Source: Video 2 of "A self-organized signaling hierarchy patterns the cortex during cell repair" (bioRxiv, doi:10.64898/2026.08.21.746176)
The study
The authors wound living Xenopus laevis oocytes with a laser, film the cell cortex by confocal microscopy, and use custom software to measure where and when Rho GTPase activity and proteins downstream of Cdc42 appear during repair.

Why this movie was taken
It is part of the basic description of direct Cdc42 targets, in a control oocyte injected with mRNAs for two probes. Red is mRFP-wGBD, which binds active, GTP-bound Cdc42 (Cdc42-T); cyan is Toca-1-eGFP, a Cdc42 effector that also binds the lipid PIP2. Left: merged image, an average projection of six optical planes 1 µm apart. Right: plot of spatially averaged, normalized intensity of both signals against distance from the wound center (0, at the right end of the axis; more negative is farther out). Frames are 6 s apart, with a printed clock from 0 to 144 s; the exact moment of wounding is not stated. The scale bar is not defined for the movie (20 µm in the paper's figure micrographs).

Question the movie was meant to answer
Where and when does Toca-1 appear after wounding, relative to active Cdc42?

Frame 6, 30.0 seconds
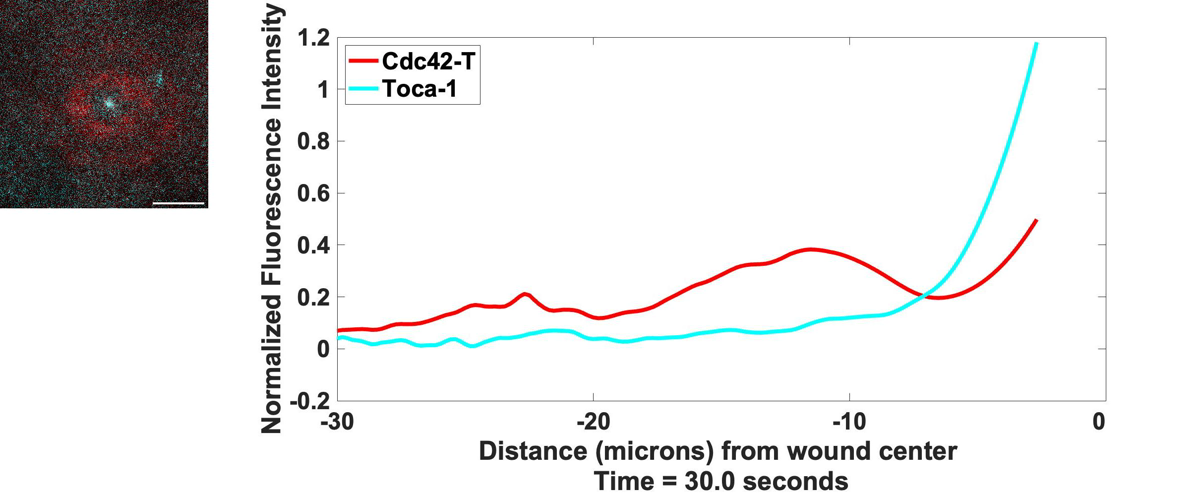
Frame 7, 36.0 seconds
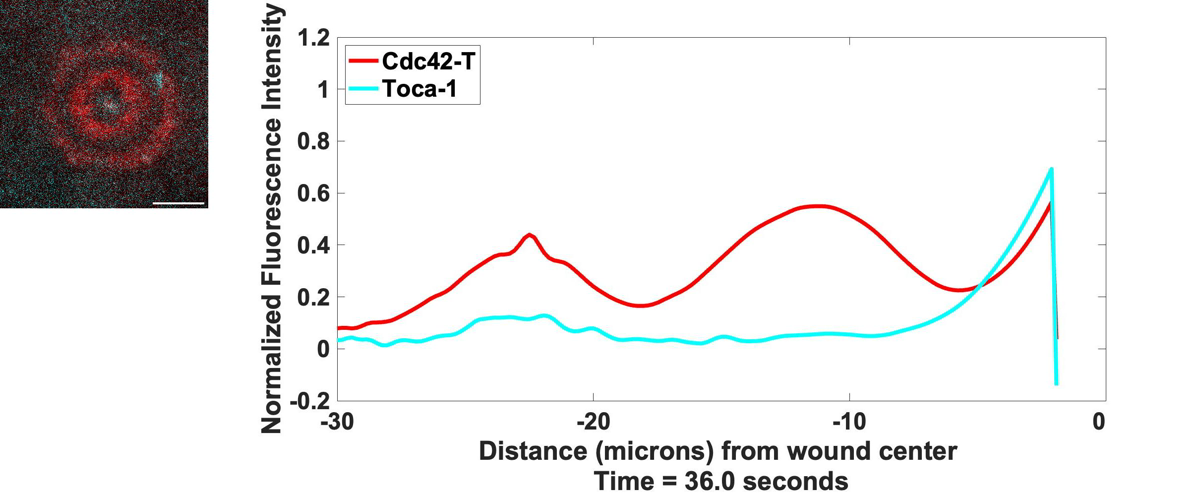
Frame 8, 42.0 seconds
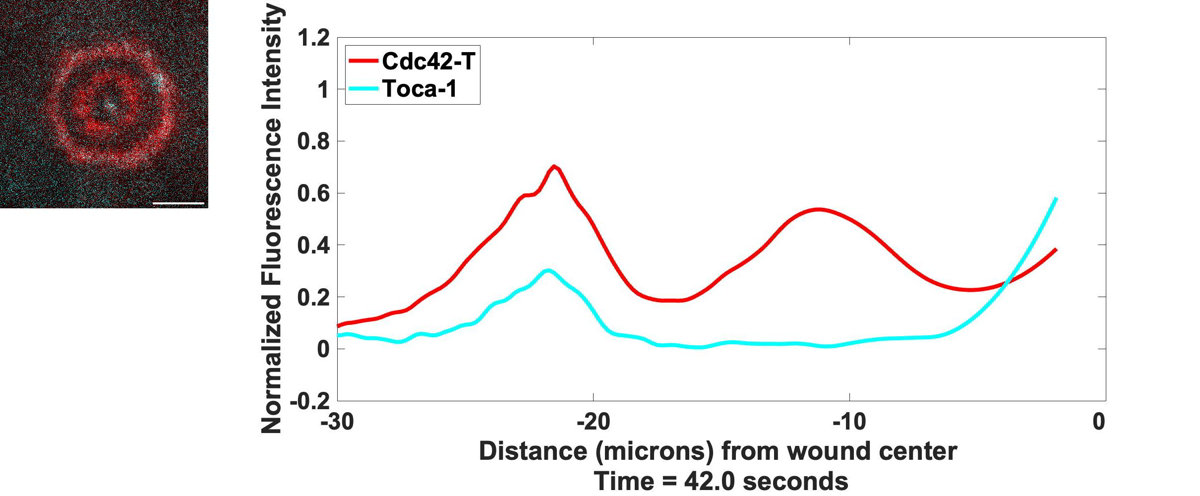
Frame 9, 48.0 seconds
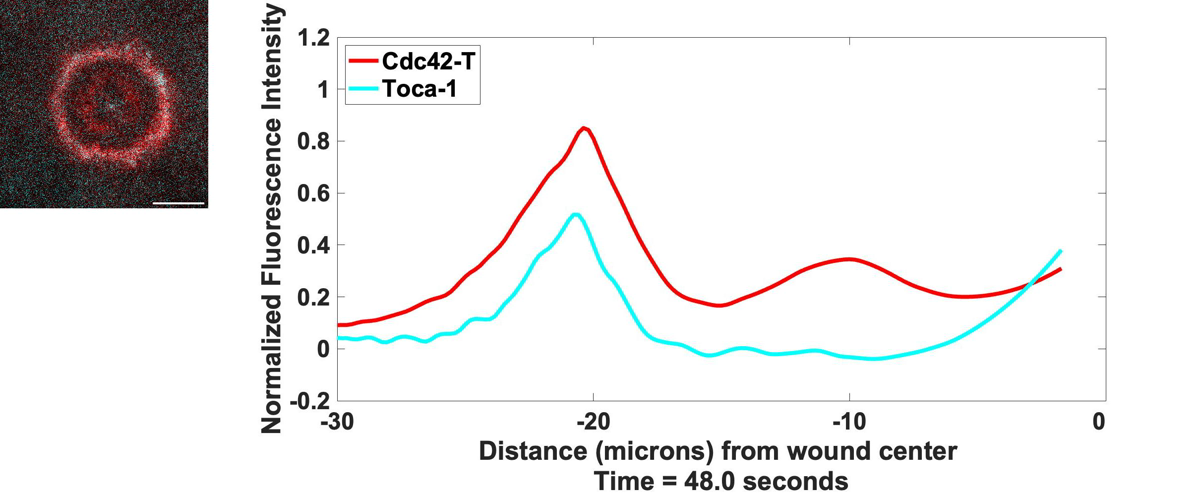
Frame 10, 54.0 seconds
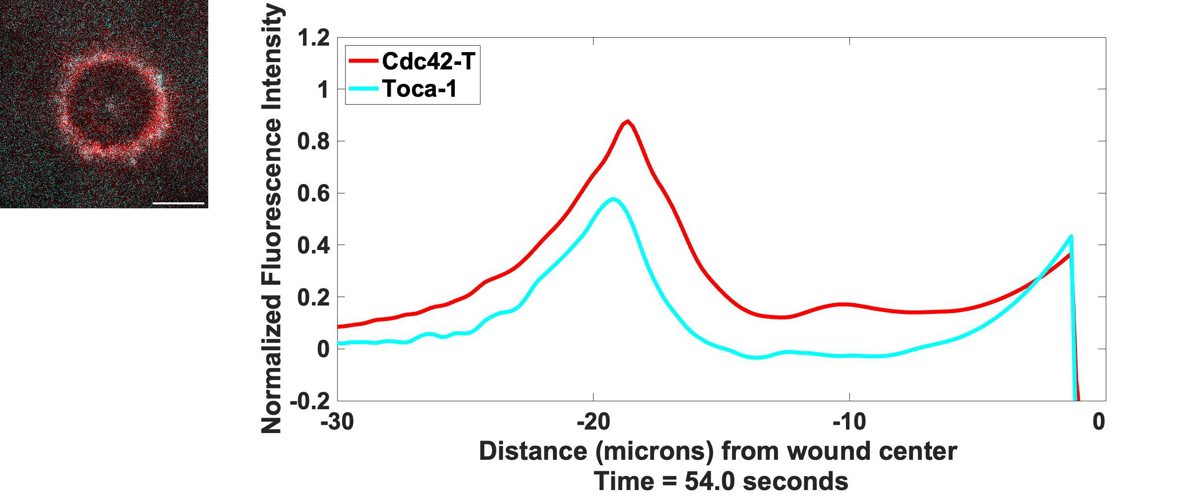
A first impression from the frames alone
A strong inner zone of active Cdc42 switches on and off without gathering its effector Toca-1. Inner Cdc42-T reaches about 0.55 by 36 s and stays high through 42 s, while Toca-1 there stays near baseline (about 0.05, then 0.02, then slightly negative). The outer zone, weaker at 36 s (about 0.44), already shows faint Toca-1, which reaches 0.30 by 42 s. The same cell therefore gives opposite effector outcomes at similar probe levels, which neither a detection threshold nor a simple delay explains well. Active Cdc42 may need a second cue (PIP2-rich plasma membrane, F-BAR-compatible membrane), the inner pool may sit on another membrane such as fused vesicles, or the wGBD probe may report a pool that Toca-1 cannot reach. This bears directly on the question of where Toca-1 appears.

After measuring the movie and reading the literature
Inner Cdc42 signal without Toca-1 in one wound
In one wounded frog egg cell, a short-lived zone marked by a probe for the active switch protein Cdc42 appeared inside the wound, but the Cdc42 partner Toca-1 gathered clearly only at the later outer ring; why is untested.

The tests that would settle the cause could not be run: there is no PIP2 or membrane marker, no single optical planes, no binding-dead wGBD probe and no second Toca-1 movie. What follows is one cell.

After wounding, the Cdc42-T probe first lights a ring about 11 µm from the centre, then the familiar ring at about 22 µm. The inner ring reaches 74 units at 36 s and 68 at 42 s while Toca-1 there falls from 4 to 1. The outer ring, dimmer at 36 s (49), already carries Toca-1 at 8, then 21 and 34. At 42 s the Toca-1:Cdc42-T ratio is 0.009 inside (CI -0.03 to 0.05) and 0.233 outside (0.20 to 0.26). Around the outer ring the two signals vary together; inside they do not. A delayed follower fitted to the outer ring predicts 25 to 29 units inside at 42-48 s, against about zero.

Some measurements weaken this. At 30 s the inner ratio is not lower than the outer one, because a faint Toca-1 haze surrounds the central flash. Toca-1 background inside also drops after wounding; referred to that lower floor, 36 s is no longer decisive, though 42 s still shows several-fold less Toca-1 inside. Weak recruitment is therefore not excluded.

An inner Cdc42-T zone also appears in 3 of 5 other opened movies (S1, S3, S5), with green and other red probes, so mRFP is not the cause. It is not distinct in S4, and S6 could not be scaled. In both movies that could be judged, Arp2/3 and cortactin lack a matching inner peak, but these are indirect targets and their interior baselines move. Pak2, a direct effector, may have a small inner shoulder (Fig S3D). I therefore do not claim that the inner pool is silent for effectors in general.

My best guess is a missing local requirement, perhaps PIP2-rich membrane or cortex. It fits the paper's statement that PIP2 rings the Cdc42 zone and that a weak-binding Toca-1 shifts outward, but PIP2 loss inside is inferred. The main rival is a probe pool that is not accessible active Cdc42.

The source plots inner Cdc42-T without caption comment (Figs 1B', 4C, 4K, S3D); Fig 3I shows this cell only at 72 s. Keyword searches found no discussion. The nearest opened paper is the source itself, whose two-input idea this extends. Earlier wound-membrane papers could not be opened, so priority is unsettled.

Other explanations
1. wGBD signal is not Cdc42-T that effectors can reach (trapped or nonspecific probe in damaged material): about 25%. For: two indirect targets also lack it; no binding-dead probe. Against: a ring that rises in about 12 s and falls; possible Pak2 shoulder. Decisive test could not be run. 2. Delay plus short lifetime: about 10%. For: Toca-1 lags Cdc42-T at the outer ring. Against: outer-fitted kinetics predict 25 to 29 units at 42-48 s, seen 1 and -2; power-law fit gave no cooperativity. Inner kinetics could differ. 3. Optics, detection or baseline drop: about 12%. For: averaged planes, no raw data, lower interior background. Against: green wGBD shows interior signal in S1 and S3; outer Toca-1 is detected at lower Cdc42-T. 4. Autofluorescence or laser burn: about 3% for the ring, which rises and fades and lacks a green counterpart in S2; likelier for the central 0-3 µm flash, which precedes Cdc42-T.

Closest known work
Nearest opened: the source preprint (keyword passages and figures), which proposes that overlapping PIP2 and Cdc42-T place Toca-1. Same two-input logic; it applies this to a 0.43 µm shift within the outer ring. Left as new: in 1 cell, a transient inner Cdc42-T zone with little or no Toca-1, plotted in S2 Video but not discussed in passages found. PMC6223217 (opened, passages): reviews concentric Rho and Cdc42 zones and Cdc42 repression in the wound interior by Abr; no Toca-1 in the passages read. Abstract only: PMC4919469 (TOCA1 HR1-Cdc42 binding and handover to N-WASP; no wounds), PMC2921345 (Toca-1, N-WASP, Cdc42 complex on membranes). Could not be opened: PMC4945144 (Davenport 2016), PMC4055264 (Vaughan 2014), PMC2171735, PMC8684735, PMC5193046; the first two are the likeliest to hold earlier reports, so priority is unsettled.

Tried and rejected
Narrowed: my first claim that the inner pool is effector-silent in general is withdrawn. Only 1 direct effector was measured in 1 cell; Arp2/3 and cortactin are indirect; Pak2 may partly respond (S3D). Rejected: crosstalk (wrong direction), mRFP-only signal, delay-only and power-law models. Measurements that go against or fail to help: frame 6 inner ratio not below outer; frame 7 depends on the baseline; S3 Arp2/3 inside starts at -20 and climbs to about -5 while Cdc42-T rises, read as refilling of a dark hole but not proven; S3 model output discarded because the tracker locked onto the inner band; S5 cortactin inside falls to -12 against a prediction of up to 29, but its interior baseline drops and both channels brighten at the very centre; S4 has no distinct inner zone; in S6 both channels rise together in the uncalibrated central band (24 and 15 units), unusable because the scale failed, and not counted for or against. S1 pairs Cdc42-T with Rho-T, so tests no effector.

